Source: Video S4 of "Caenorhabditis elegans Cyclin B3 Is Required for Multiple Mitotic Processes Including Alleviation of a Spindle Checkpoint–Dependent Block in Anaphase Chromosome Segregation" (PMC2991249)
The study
The authors deplete CYB-3, a B-type cyclin (a partner of cyclin-dependent kinases), by feeding young hermaphrodites bacteria that express cyb-3 double-stranded RNA. They film fertilised oocytes and one-cell embryos to test what CYB-3 does in meiosis and the first mitosis.

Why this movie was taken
It is the cyb-3(RNAi) movie of a pair; the other (Video S3) is a control(RNAi) embryo. The strain is TH32, which expresses GFP::histone H2B (chromosomes) and GFP::γ-tubulin (centrosomes), so both markers appear in the same green channel. Single panel: one embryo fills the centre and parts of others show at the edges. Spinning disk confocal, 60x lens, Z-sections of 1 µm, one image every 30 s; the printed clock runs from about 1 s to 1322 s (about 22 min). A Z value is also printed; whether frames are single planes or projections is not stated. No scale bar; the direction of the anterior end is not stated for this movie.

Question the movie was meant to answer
How do the two pronuclei, their chromosomes and the centrosomes behave over time in a one-cell embryo depleted of CYB-3?

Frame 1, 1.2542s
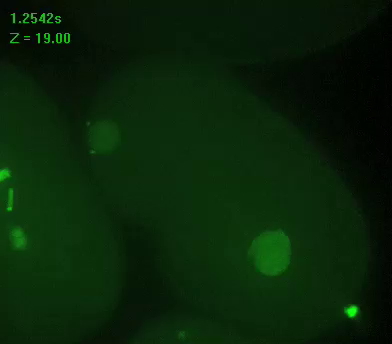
This one-cell embryo holds two separate sets of chromosomes that must be brought together for its first mitosis. The larger pronucleus lies nearest the intense GFP::H2B spot at the embryo's edge, probably a polar body left by meiosis; that makes it the oocyte pronucleus and marks the likely anterior end. The smaller pronucleus at the opposite end is the sperm's, because two faint γ-tubulin points, the sperm-derived centrosomes, flank its cortex-facing side.

In normal embryos, the centrosomes grow microtubule asters, and dynein draws the oocyte pronucleus along them toward the sperm pronucleus. The joined pair then centres and rotates, before the envelopes break down and a spindle forms. Cyclin-dependent kinases drive much of this, so depleting CYB-3 tests which steps need this particular cyclin.

The embryo is now before pronuclear meeting. Histone signal fills both pronuclei diffusely, so the chromatin is still largely decondensed, and the separated centrosomes carry little γ-tubulin.

The pronuclei are strikingly unequal: the oocyte's has nearly twice the sperm's outline area and brighter histone, whereas the two match in the control embryo of this strain. Only one polar body is visible, against two in the control. The oocyte pronucleus may therefore have kept chromosomes meant for the second polar body, since worm CYB-3 is needed for meiotic anaphase (PMC7660922), although a body out of focus cannot be excluded.

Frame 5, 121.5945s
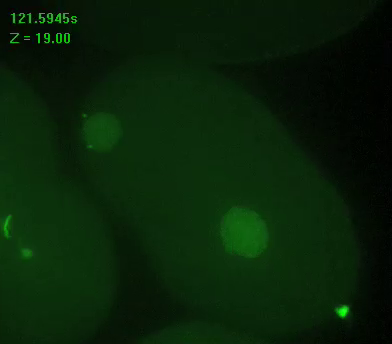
The oocyte pronucleus has begun its journey toward the sperm pronucleus, so this early step still works in the CYB-3-depleted embryo. Measured against the polar body, which removes the embryo's drift, it advances steadily inward, shortening the gap between pronuclei by roughly a seventh in two minutes. The sperm pronucleus stays near the posterior cortex. Dynein pulling along the sperm asters is the probable motor, though neither dynein nor microtubules are labelled; in normal embryos this slow phase precedes a faster final approach.

Both pronuclei also enlarge, the sperm's more clearly, probably as nuclear import and chromatin decondensation continue, although a shift in focus could add to this. The centrosomes remain beside the sperm pronucleus and move slightly apart as it grows, with no clear gain in γ-tubulin. Histone signal is still diffuse, without discernible chromosomes. Condensation is therefore not yet evident, but before pronuclear meeting that alone does not show a defect.

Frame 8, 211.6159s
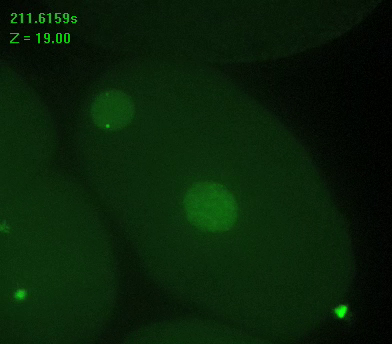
The oocyte pronucleus is accelerating toward the sperm pronucleus, as expected when it comes within stronger reach of the sperm asters, so CYB-3 depletion is not blocking migration. The gap between pronuclear centres closes by about a fifth in 90 s, at clearly more than the earlier average rate. The oocyte pronucleus makes nearly all of this advance; the sperm pronucleus only shifts sideways near the posterior cortex, perhaps partly because the embryo rocks.

The centrosomes now lie more nearly on opposite sides of the sperm pronucleus, having left its cortex-facing side. Dynein on the nuclear envelope and pulling by cortical and cytoplasmic forces probably spread them, though pronuclear rotation could contribute. One fades and reappears, so its unequal γ-tubulin signal is probably focus, not unequal maturation.

Both pronuclei keep swelling. The oocyte's histone signal looks slightly mottled, possibly early chromatin compaction, but no discrete chromosomes are visible.

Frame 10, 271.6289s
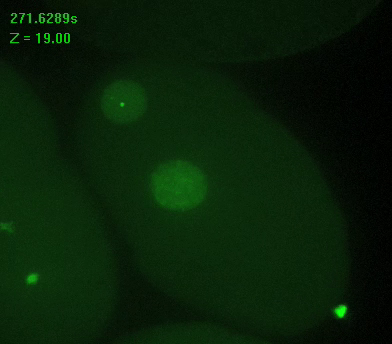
The oocyte pronucleus has entered the fast phase of its migration, so the pulling machinery works well with CYB-3 depleted. The gap between pronuclear centres shrinks by more than a quarter in 60 s, and most of that happens in the second half-minute, when the oocyte pronucleus moves about twice as far as in the first. This fits its envelope capturing more sperm-aster microtubules as it nears them, giving dynein more tracks to walk along. The sperm pronucleus slides sideways, staying near the posterior cortex.

The two γ-tubulin points now overlie the sperm pronucleus and appear less than half as far apart. The centrosomes have probably not come back together: the centrosome–pronucleus complex has more likely rolled, tilting their axis toward the viewer, with the fainter one deeper. True convergence on one face cannot be excluded. Neither has clearly gained γ-tubulin.

The oocyte's chromatin remains only finely mottled and the sperm's smooth, with no discrete chromosomes in either. In the control embryo at a similar pronuclear approach, both chromatin sets are already coarsely granular and the γ-tubulin points are larger, so condensation and centrosome maturation both appear behind migration here.

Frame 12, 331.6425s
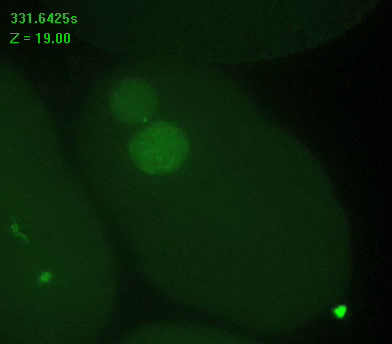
The two pronuclei have met, or come within a hair of it, near the posterior cortex, so neither oocyte pronucleus migration nor its capture by the sperm asters is blocked by CYB-3 depletion. The distance between their centres falls by nearly half in 60 s, at a similar fast rate in both half-minutes, and almost all of this is travel by the oocyte pronucleus.

One centrosome passes from over the middle of the sperm pronucleus to its margin, at the junction with the oocyte pronucleus. This supports the idea that the centrosome–pronucleus complex is rolling, and places an aster where it could hold both envelopes. Its partner is lost from view, probably out of focus. The visible γ-tubulin point is small, about half as wide as a control centrosome at meeting, so maturation is late.

The oocyte's chromatin is becoming more granular while the sperm's stays smooth. Chromosome condensation is therefore late relative to migration: in the control embryo, both pronuclei hold distinct condensed threads half a minute before they meet, and the two centrosomes already lie on opposite sides of the junction.

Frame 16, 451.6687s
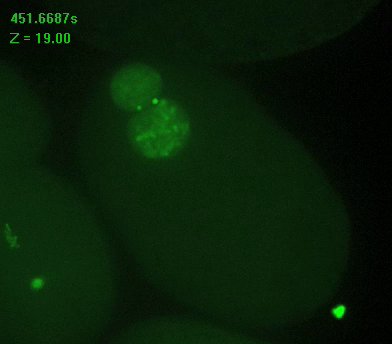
The oocyte pronucleus is now condensing its chromosomes, so CYB-3 depletion does not block condensation, though it comes about two minutes after meeting rather than before it as in the control. Its granular chromatin coarsens over the first minute and sharpens into short rods and threads by the end, with darker gaps between them. The sperm pronucleus lags: its histone signal grows brighter and faintly mottled but shows no discrete chromosomes. The two sets therefore seem to condense out of step despite sharing a cytoplasm, perhaps because the small sperm pronucleus has imported fewer condensation factors; focus may exaggerate the difference.

The pronuclei are now pressed together, but they have not started centring; the pair instead edges closer to the posterior cortex. The control pair is already moving inward within a minute or two of meeting, so centration is delayed here.

Both centrosomes now sit at the pronuclear junction, and the missing one's return supports loss of focus earlier. The brighter one's γ-tubulin signal roughly doubles within one half-minute and then nearly holds, so an abrupt return to focus explains it at least as well as maturation. Its partner stays weak, probably deeper.

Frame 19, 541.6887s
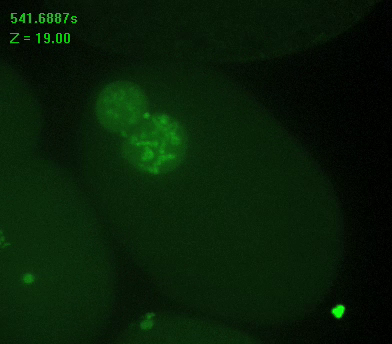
The joined pronuclei are advancing through prophase, and the sperm set begins to follow: its smooth histone signal breaks into patches and faint short threads over the last minute. The oocyte's chromosomes thicken into clearer rods separated by darker nucleoplasm. Sperm condensation is therefore late rather than blocked, although the two sets remain out of step.

The centrosomes spread along the pronuclear junction at each step, increasing their apparent separation by roughly two-thirds and ending near its opposite edges. Dynein on both envelopes probably pulls them apart, though tilting of their axis could contribute. Neither gains γ-tubulin signal, and the brighter one dims, so maturation is not yet evident.

The pair shifts mostly sideways and only slightly toward the polar body, while the embryo itself rocks, so centration is weak at best more than three minutes after meeting. The control pair has reached the embryo's middle by then. The centrosome axis still lies across the embryo's long axis: the rotation that would normally align the spindle has not happened.

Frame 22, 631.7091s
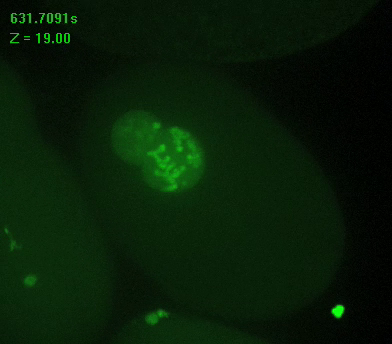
The joined pronuclei are now centring, so CYB-3 depletion delays or slows this step rather than abolishing it. The pair moves inward over each half-minute and speeds up, while the polar body stays put. Dynein pulling on the asters' microtubules probably drives this. The line joining the two pronuclei also turns roughly 15° away from the embryo's long axis, possibly the start of rotation. With one centrosome lost from view, the centrosome axis cannot confirm that.

The visible centrosome stays at the junction and is maturing: its γ-tubulin focus widens by about a third and its total signal rises by more than half. A stronger aster would help pull the pair inward, which may be why centration begins now.

The oocyte's chromosomes compact further into shorter, separate rods. Histone signal in the nucleoplasm still ends sharply at both pronuclear edges, suggesting that the envelopes still hold. The sperm chromatin shows faint threads at about 572 s but looks nearly smooth by about 602 s. So quick a loss is better explained by threads leaving focus than by decondensation, so the apparent lag of this set cannot be timed precisely.

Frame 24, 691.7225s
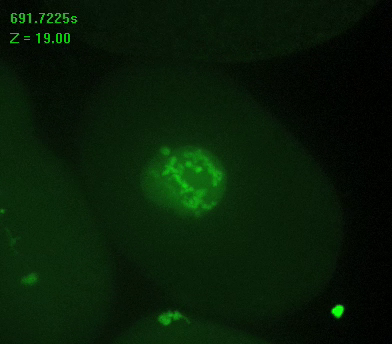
The joined pronuclei are centring and rotating together, so CYB-3 depletion delays these movements but does not abolish them. The pair moves further inward over each half-minute and nears the embryo's middle. The line joining the pronuclei turns about 30° more, steadily and in the same direction, supporting real rotation. This carries the visible centrosome toward the posterior side, as spindle alignment would require, though alignment is incomplete. Dynein pulling on both asters is the probable driver.

The pronuclei also overlap increasingly, so the pair has probably tipped in depth, leaving most of the sperm pronucleus beneath the oocyte's. Its chromatin therefore cannot be judged here.

The oocyte's condensed chromosomes now line the pronuclear margin, leaving a clear centre. Nucleoplasmic histone remains confined, so the envelopes probably still hold. The visible centrosome is broader, and although its peak is dimmer its total γ-tubulin signal rises by about a fifth. Maturation is therefore continuing, because defocus alone would spread the signal without adding to it.

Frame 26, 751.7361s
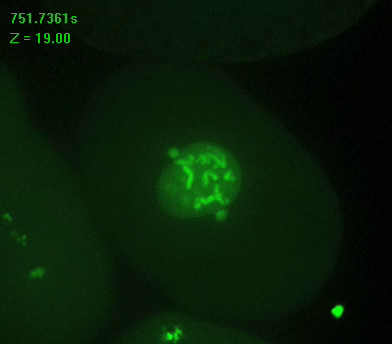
The joined pronuclei have almost finished rotating, so despite CYB-3 depletion the embryo can place its centrosomes for a spindle along the long axis. Both γ-tubulin foci now flank the pair at opposite ends of the pronuclear junction, one facing the polar body and the other the posterior. Their axis turns by roughly 10° in the first half-minute, then holds close to the long axis while the pair keeps moving inward. The aster pulling forces have therefore probably reached balance in orientation before position.

The two centrosomes look similarly broad and strong, so both have recruited γ-tubulin. The measured focus is now as wide as those in the control just before its envelopes open: maturation is late but reaches full size.

The oocyte's chromosomes are now thick, well-separated rods. The sperm pronucleus, more exposed beside them, still shows only faint patches, so lagging condensation regains support, although threads at another depth remain possible. Nucleoplasmic histone stays sharply confined, suggesting that the envelopes have not yet broken down.

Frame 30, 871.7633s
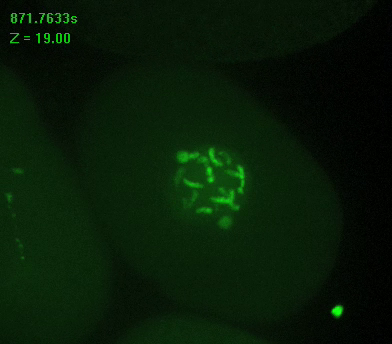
The nuclear envelopes have now become permeable, taking the embryo from prophase into prometaphase, so mitotic entry can occur despite CYB-3 depletion. Free histone in the nucleoplasm dims slightly by about 842 s, then falls sharply over the last half-minute in both pronuclei together, while chromosome signal persists. This fits soluble histone escaping into the cytoplasm as CDK activity drives pore and lamina disassembly, though envelope remnants are unlabelled. It comes about nine minutes after meeting, compared with three to three and a half in the control embryo, so prophase is prolonged well over twofold.

The oocyte chromosomes are crisp, separate rods. Condensed rods also appear in the sperm region, faintly at first, so sperm condensation was late or partly out of focus rather than blocked. The rods are numerous and appear to exceed a normal zygote's twelve, as expected if the oocyte pronucleus kept an extra set, but overlap prevents a firm count.

Both centrosomes hold their separation while inward movement continues modestly. The chromosomes remain scattered between them, with no alignment yet, as expected just after breakdown.

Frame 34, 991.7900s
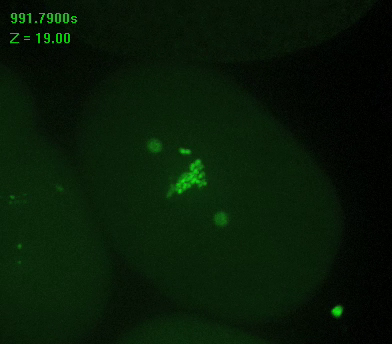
The spindle is now gathering both parental chromosome sets toward a metaphase plate, so prometaphase congression can proceed with CYB-3 depleted. Scattered rods draw in most clearly after about 902 s; by the end most form a dense band across the spindle axis, though it is uneven and wedge-shaped. Spindle microtubules, attached at kinetochores, probably drive this. At least one chromosome remains off the plate near the posterior centrosome. Its earlier companion is no longer distinct and may have joined the plate or left focus, so alignment is incomplete.

The centrosomes separate steadily, by about a quarter, consistent with outward pole forces. In the last half-minute, the axis turns roughly 10° closer to the embryo's long axis and the spindle shifts posteriorly, with the posterior pole moving most; in normal embryos, cortical pulling produces such displacement.

No sister separation is visible. At just over two minutes after the nucleoplasmic histone escaped, that is not yet evidently late.

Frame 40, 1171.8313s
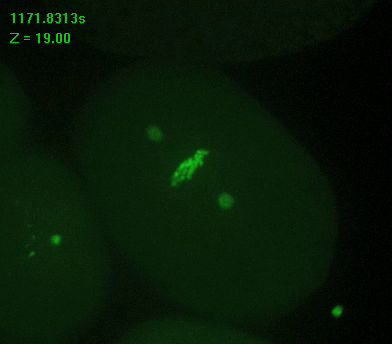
The embryo completes congression, then stays in metaphase: CYB-3 depletion leaves plate formation intact, but anaphase has not begun. The outlying chromosome near the posterior centrosome is no longer separate by about 1022 s, and the wedge tightens into a narrow plate by about 1082 s. It has presumably been captured and carried in along spindle microtubules. The plate then persists, flexing and varying in thickness. Its end appearance, with rods and darker gaps, could reflect tilt or loosening; it is not two separating sister sets.

The centrosomes keep an almost constant separation, so the spindle has reached steady length without anaphase elongation. It moves slightly further posteriorly at first, then mainly rocks.

Five minutes after envelope permeabilisation, anaphase is probably late, since normal one-cell embryos usually reach it in about three. Persistent checkpoint signalling from kinetochores or failure to activate APC/C and separase could explain this; neither is labelled here.

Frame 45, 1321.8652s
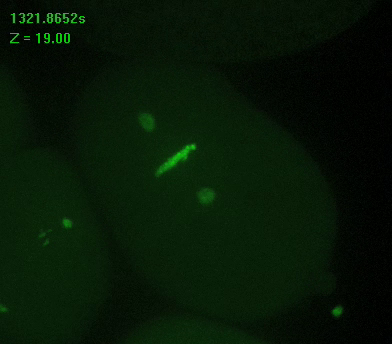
The embryo remains in metaphase to the end of the movie, so with CYB-3 depleted it builds a plate but does not separate its chromosomes in the time filmed. The loose, thick plate narrows by about 1232 s and is a thin line by 1262 s; the earlier gaps were therefore tilt or transient loosening, not the start of separation.

The centrosomes stay almost the same distance apart, so there is no anaphase elongation. The spindle swings about 15°, then partly back, with the plate turning with it, and ends nearer the posterior. Cortical pulling probably still acts on the asters, though the embryo also rocks. The posterior centrosome becomes more oval, possibly stretched by pulling forces or changed by focus.

Nearly eight minutes after envelope permeabilisation, anaphase is clearly late: the control's sisters part about three minutes after the same step. Sustained checkpoint signalling, keeping separase off and cohesin uncut, is the likely brake, because inactivating the checkpoint restores anaphase without CYB-3 (PMC7660922), and sisters part in the companion embryo lacking both CYB-3 and the checkpoint protein MDF-1. This movie labels neither. A small bulge near the polar body suggests local cortical contractility, but no clear cleavage furrow has formed.

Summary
After fertilisation, the embryo must unite two pronuclei, condense their chromosomes and build a spindle between the sperm-derived centrosomes. With CYB-3 depleted, most of this sequence still runs, but late. The oocyte pronucleus, much larger than the sperm's, accelerates after about 212 s and meets it near the posterior cortex by about 332 s, probably through dynein pulling on astral microtubules. At meeting the chromosomes are not condensed and the centrosomes are small, whereas the control already has condensed threads and large centrosomes. The oocyte chromosomes condense into rods by about 452 s, while the sperm set appears to lag. The pair hardly centres before about 542 s, then moves inward and rotates until about 752 s, as the centrosomes gain γ-tubulin.

Nucleoplasmic histone escapes between about 842 and 872 s, marking envelope permeabilisation. The chromosomes then congress and form a tight plate by about 1082 s. There the system stops: the plate flexes and the spindle swings, but sister chromatids stay together and the poles do not move apart through 1322 s. CYB-3 is therefore needed for timely prophase and, most strikingly, for leaving metaphase.

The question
Pronuclei migrate and meet (1–332 s), chromosomes condense (452–872 s, sperm set apparently later), and the pair centres and rotates (542–752 s). Centrosomes enlarge from about 572 s, reach control width by about 752 s and become spindle poles. Chromosomes align by 1082 s but do not separate by 1322 s, at least 7.5 minutes after permeabilisation; the control's sisters part in about three. Against the same control, meeting to permeabilisation takes about nine minutes instead of three to three and a half, and condensation and centration follow meeting late. Only one embryo of each kind is compared, filming ends before the arrest's duration is known, and focus limits the sperm-chromatin and early centrosome readings.

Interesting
1. The pronuclei are unequal: the oocyte's has nearly twice the sperm's outline area and several times its histone signal, only one polar body is seen, and the mitotic rods look too many for a normal zygote. The second meiotic division probably failed; in the companion cyb-3(RNAi) meiosis movie only one polar body leaves and the second meiotic figure does not separate. Confidence is moderate; full-depth chromosome counts from meiosis onward would test it.

2. The two pronuclei seem to condense out of step (452–752 s), unlike the control of this strain. The small sperm pronucleus may import too few condensation factors. Confidence is low to moderate, because threads leave focus and a control embryo of another strain (Video S5) also shows the oocyte set ahead. Full-depth imaging with GFP-tagged condensin would test it.

3. The metaphase spindle keeps its length while swinging and ending nearer the posterior (1082–1322 s). Cortical pulling may thus act before anaphase elongation is permitted. Confidence is moderate, since the embryo rocks; depleting GPR-1/2 or cutting the spindle with a laser would test it. The spindle checkpoint probably holds the sisters together, because they part in the companion embryo lacking both CYB-3 and MDF-1; how CYB-3 loss keeps the checkpoint on is the open question.

